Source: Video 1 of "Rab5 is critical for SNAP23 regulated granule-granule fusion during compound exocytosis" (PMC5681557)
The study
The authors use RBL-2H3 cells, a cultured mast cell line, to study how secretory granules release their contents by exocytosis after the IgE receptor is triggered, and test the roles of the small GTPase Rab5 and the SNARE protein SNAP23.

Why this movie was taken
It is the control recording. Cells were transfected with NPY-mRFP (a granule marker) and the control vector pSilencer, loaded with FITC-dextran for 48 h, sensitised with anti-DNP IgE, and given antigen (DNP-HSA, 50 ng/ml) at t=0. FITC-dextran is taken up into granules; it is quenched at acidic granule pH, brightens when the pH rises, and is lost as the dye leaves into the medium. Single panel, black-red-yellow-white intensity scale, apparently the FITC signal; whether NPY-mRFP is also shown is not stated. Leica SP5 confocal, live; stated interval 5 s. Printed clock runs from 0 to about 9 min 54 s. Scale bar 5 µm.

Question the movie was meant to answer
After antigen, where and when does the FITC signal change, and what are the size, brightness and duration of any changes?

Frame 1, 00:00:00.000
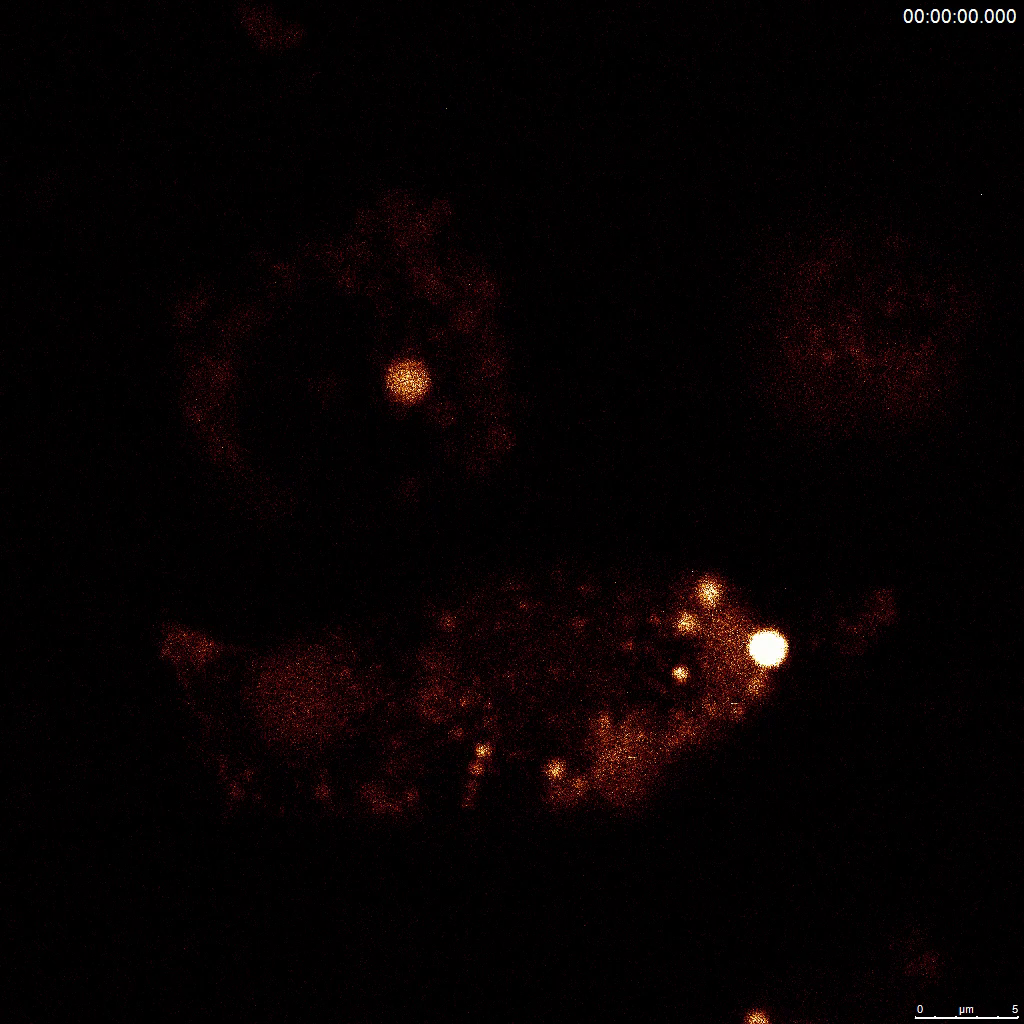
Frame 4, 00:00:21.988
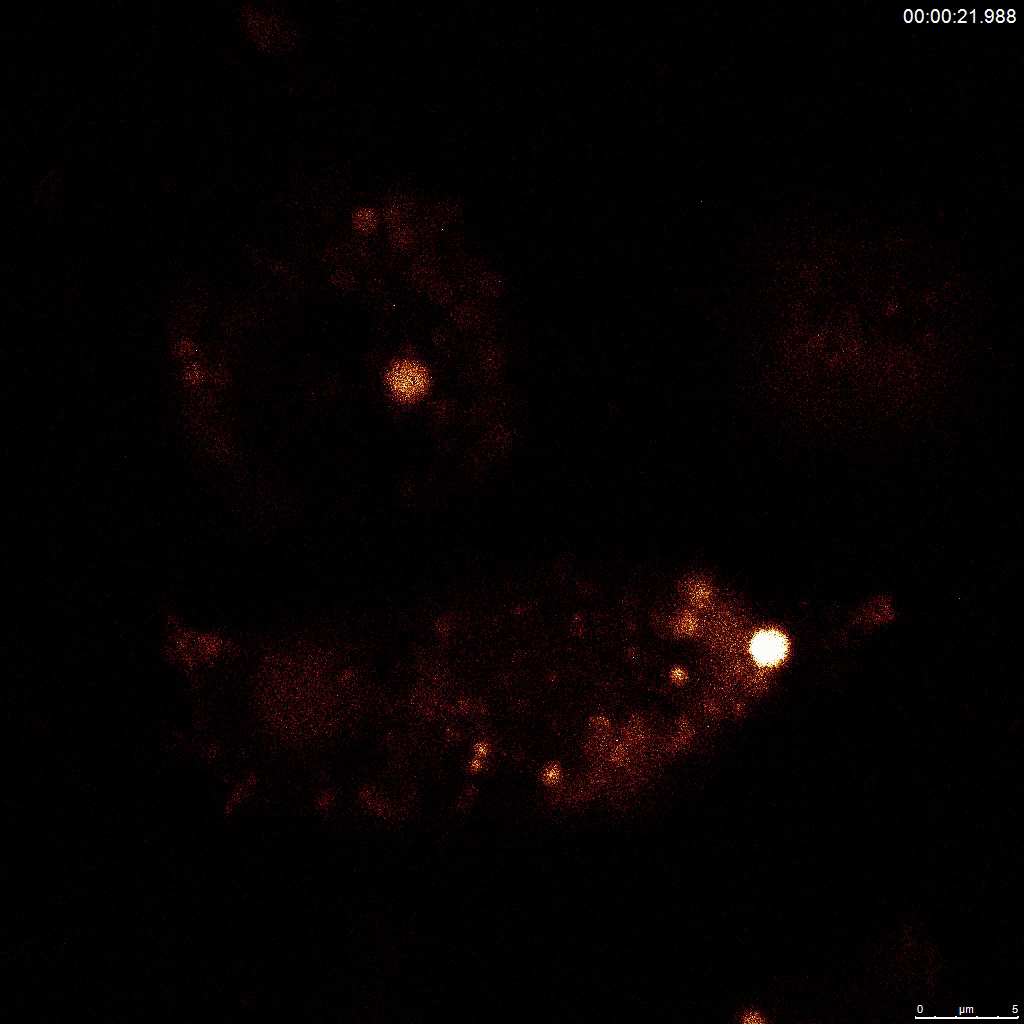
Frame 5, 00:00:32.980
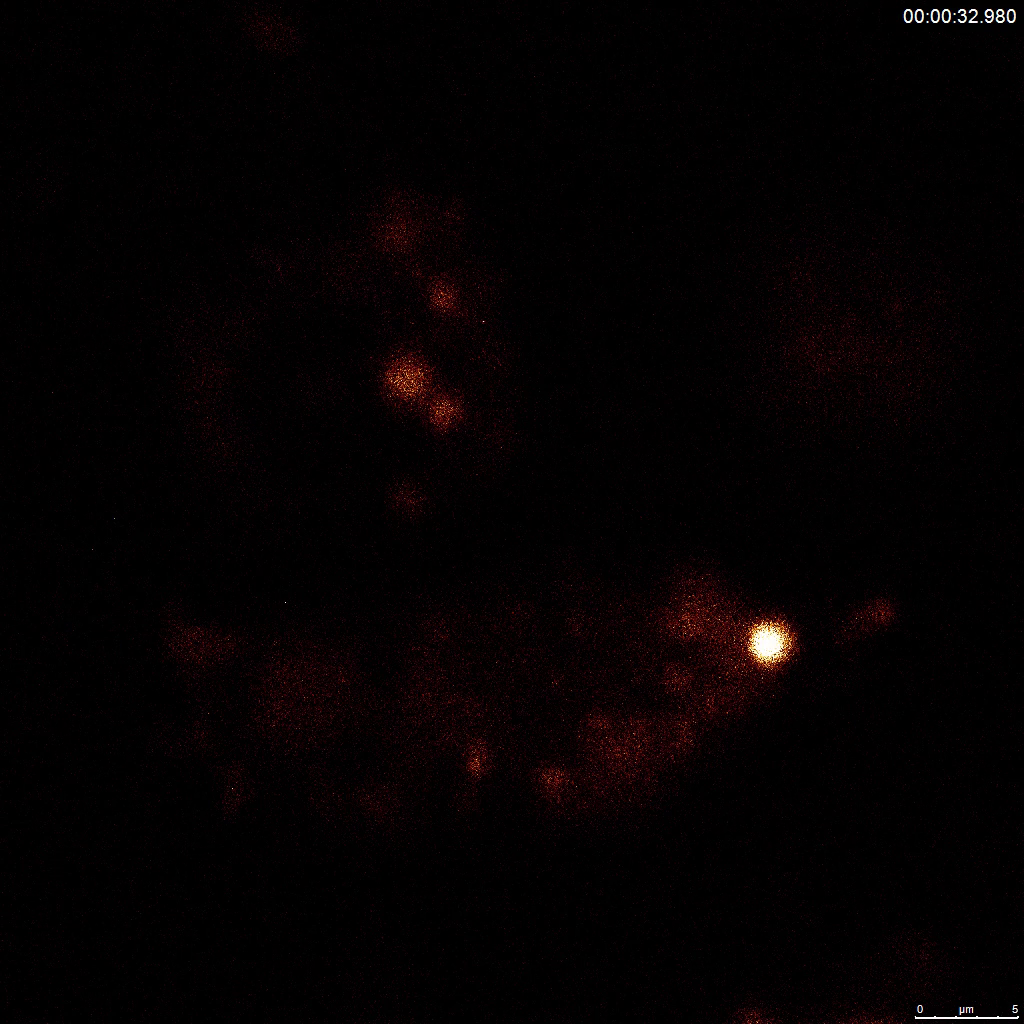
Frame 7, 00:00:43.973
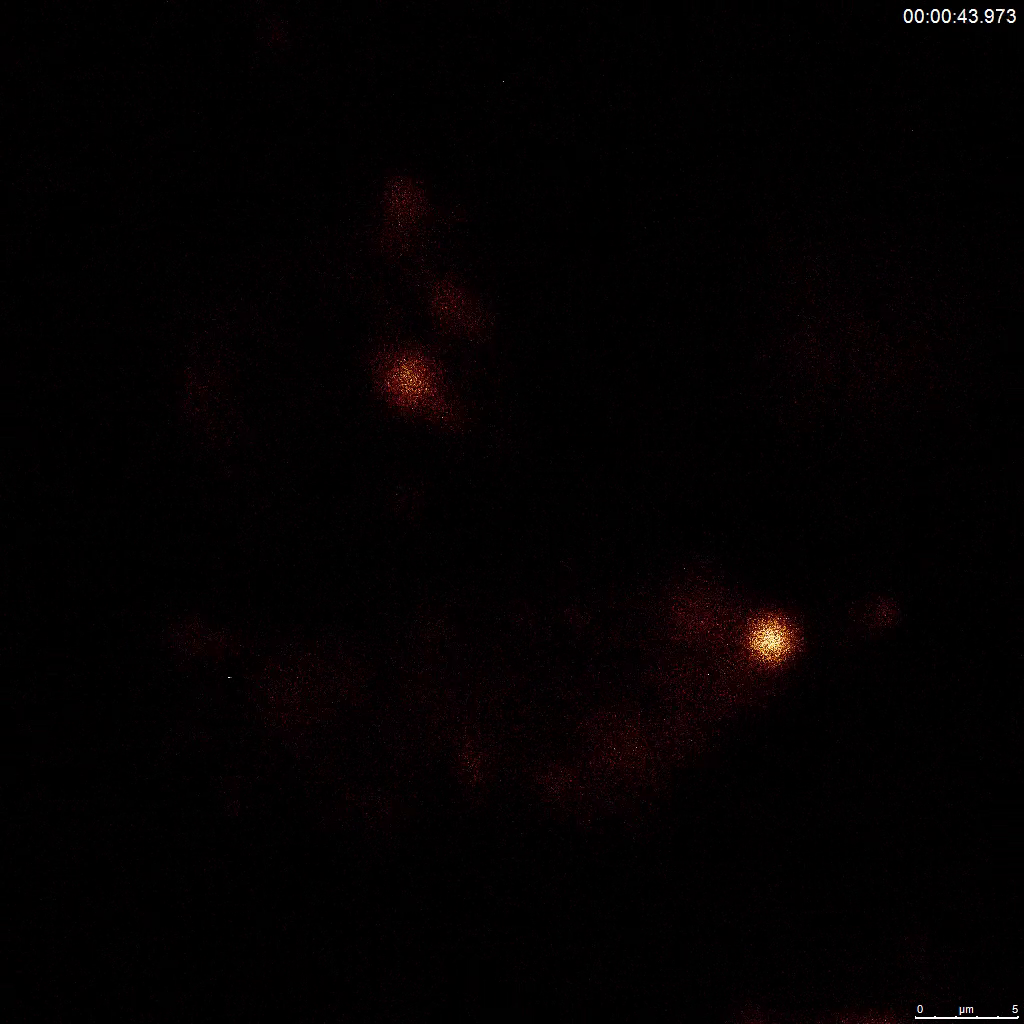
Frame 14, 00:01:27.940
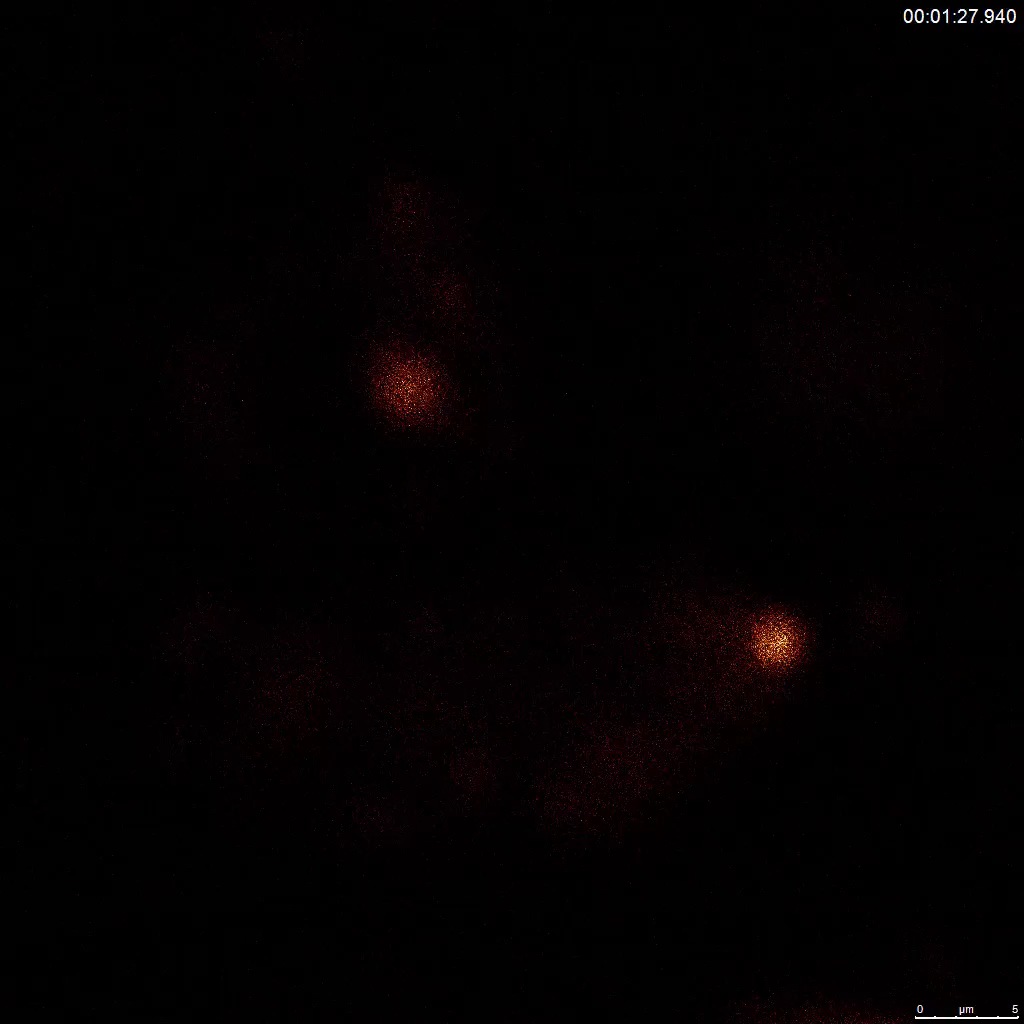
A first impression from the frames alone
A pre-existing giant dim body, about 4.5 µm across, flashes and empties as one unit in under 22 s. Seen: an evenly dim round body is present from antigen addition. At 99 s the brightest structure in the field lies within roughly half a micrometre of its centre. By 110 s it has gone, and the site is darker than before while two bright reference compartments hold steady. Known: FITC-dextran is quenched in acidic granules and brightens as the pH rises. Inference: a very large acidic granule opened a wide pore and lost nearly all its dye. If granule-granule fusion built it, that fusion was over before stimulation, so a large compound-looking event can also be brief. This complicates using duration alone to recognise compound exocytosis. The faint glow around the cell at 99 s may be escaping dye.

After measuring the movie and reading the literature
Giant dim compartment flashes once, then goes dark
In one control mast cell, a dim compartment nearly 5 micrometres wide that was already there when antigen was added lit up in a single time point, a one-sided glow appeared outside the cell, and the site stayed dark for the remaining eight minutes; what kind of compartment it was is not known.

What cannot be tested comes first: no granule marker is displayed here, sampling is 11 s, and the event was seen once, in one cell. The kind of compartment and the opening of a pore are therefore inferred.

A mast cell can release its stores one granule at a time or from granules joined together. In this control recording the broad end of one elongated cell holds a dim round body nearly 5 µm across from the moment antigen is added. Everything fades between about 22 and 55 s as focus is lost, so that fade is not emptying. At 99 s the site holds the largest transient in the movie. At 110 s it is gone.

The site goes from 13.7 to 320 to 6.3 display units and stays at 4.4-7.3 for eight minutes, while mid-cell cytoplasm and two reference bodies do not fall. The flash is one distinct image shown twice, so it lasted under 22 s. In that image only, glow rises west and north of the cell, five-fold and 3.5-fold, but not in an equally near region to the east inside the cell. This favours escaping dye over glare.

Some measurements go against a simple reading. The flash is narrower than the body (3.45 µm) and lies 0.4 to 1.0 µm from its centre, so filling as one unit is not shown. Focus was still changing afterwards, and coding blurs the halo. I put release from this body at 75-80%, and a granule origin at about 45%. As a sphere it would be 54-62 µm3, against 2.1-3.1 µm3 reported for control granules; an endolysosome or vacuole loaded with dextran fits too.

None of the five other movies repeats the full pattern. Videos 2, 5 and 6 show no giant flash, though two are sampled at 30 s. In active-Rab5 cells three large flashes appear in one step; one fades within a few kept frames, without a measurable dim body beforehand, and two fade slowly and incompletely.

The paper describes 'large, yet transient' structures in this movie, but Fig. 6b shows only a later event. Its scheme opposes short small bursts to large sustained ones. One large brief event fits neither neatly, which is a caution about duration and no more. The nearest papers opened are the source and PMC4214793, where large CD63 vesicles form after antigen. A 1990 paper on multigranular exocytosis was not read. I score this a new case of a known kind.

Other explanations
1. Other dextran-loaded endolysosome or vacuole releasing or rupturing outwards, about 30-35%. For: 48 h bulk uptake, size far above a control granule, no marker. Against: nothing in this movie. 2. A different bright object over or passing the body, about 10%. For: offset of 0.4-1.0 µm, flash smaller than body, focus still drifting. Against: body is lost at the same step and does not return, glow lies outside the cell. 3. Several granules fusing in sequence within the 11 s gap, about 5-10%. For: cannot be excluded at this interval. Against: a single smooth peak at a pre-existing body. 4. Kiss-and-run with re-acidification, under 5%. Against: site stays below its earlier level for 8 min. 5. Nucleus or out-of-focus cytoplasm mistaken for a body, under 5%. Against: vanishes with the flash. 6. Coding, repeated frame or saturation, under 5%. Frames are repeated, but the flash is a distinct image without saturation.

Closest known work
Nearest opened: PMC5681557 (source; most of the text and Fig. 6). Same: giant FITC-dextran granules dequench and lose signal after antigen. Differs: active-Rab5 cells and sequential fusion. PMC4214793 (opened in passages). Same: wild-type RBL-2H3, compartments above 2.5 µm, CD63-positive, in over half of cells after antigen. Differs: they appear after stimulation (resting granules mostly under 1 µm) and release is not followed. Left as new: one control-cell example in which a body already near 5 µm at t=0 is lost in one or two samples. Leads not opened: Alvarez de Toledo and Fernandez 1990, PMC2216328, 'Compound versus multigranular exocytosis in peritoneal mast cells', and Williams and Webb 2000, both seen only in that reference list; PMC12141310 and PMC11977352, abstract openings only. Since PMC2216328 was not read, I claim no novelty for the multigranular mode.

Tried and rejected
Focus drift as the cause of the drop at 110 s: rejected, references and mid-cell do not fall then; accepted for most of the dimming between 22 and 55 s. Symmetric optical glare as the source of the halo: unlikely, as it is one-sided, though coding blocks limit its shape. My first coordinates for the upper reference ('ref1') missed it; corrected in a check. Transient detector: the 99 s flash ranks first in its movie (8160 px), which shows that it finds a visible case; nothing above 128 px in Videos 2, 5 and 6. Videos 3 and 4 gave partial resemblance only. Kept-frame steps there were not converted to seconds.

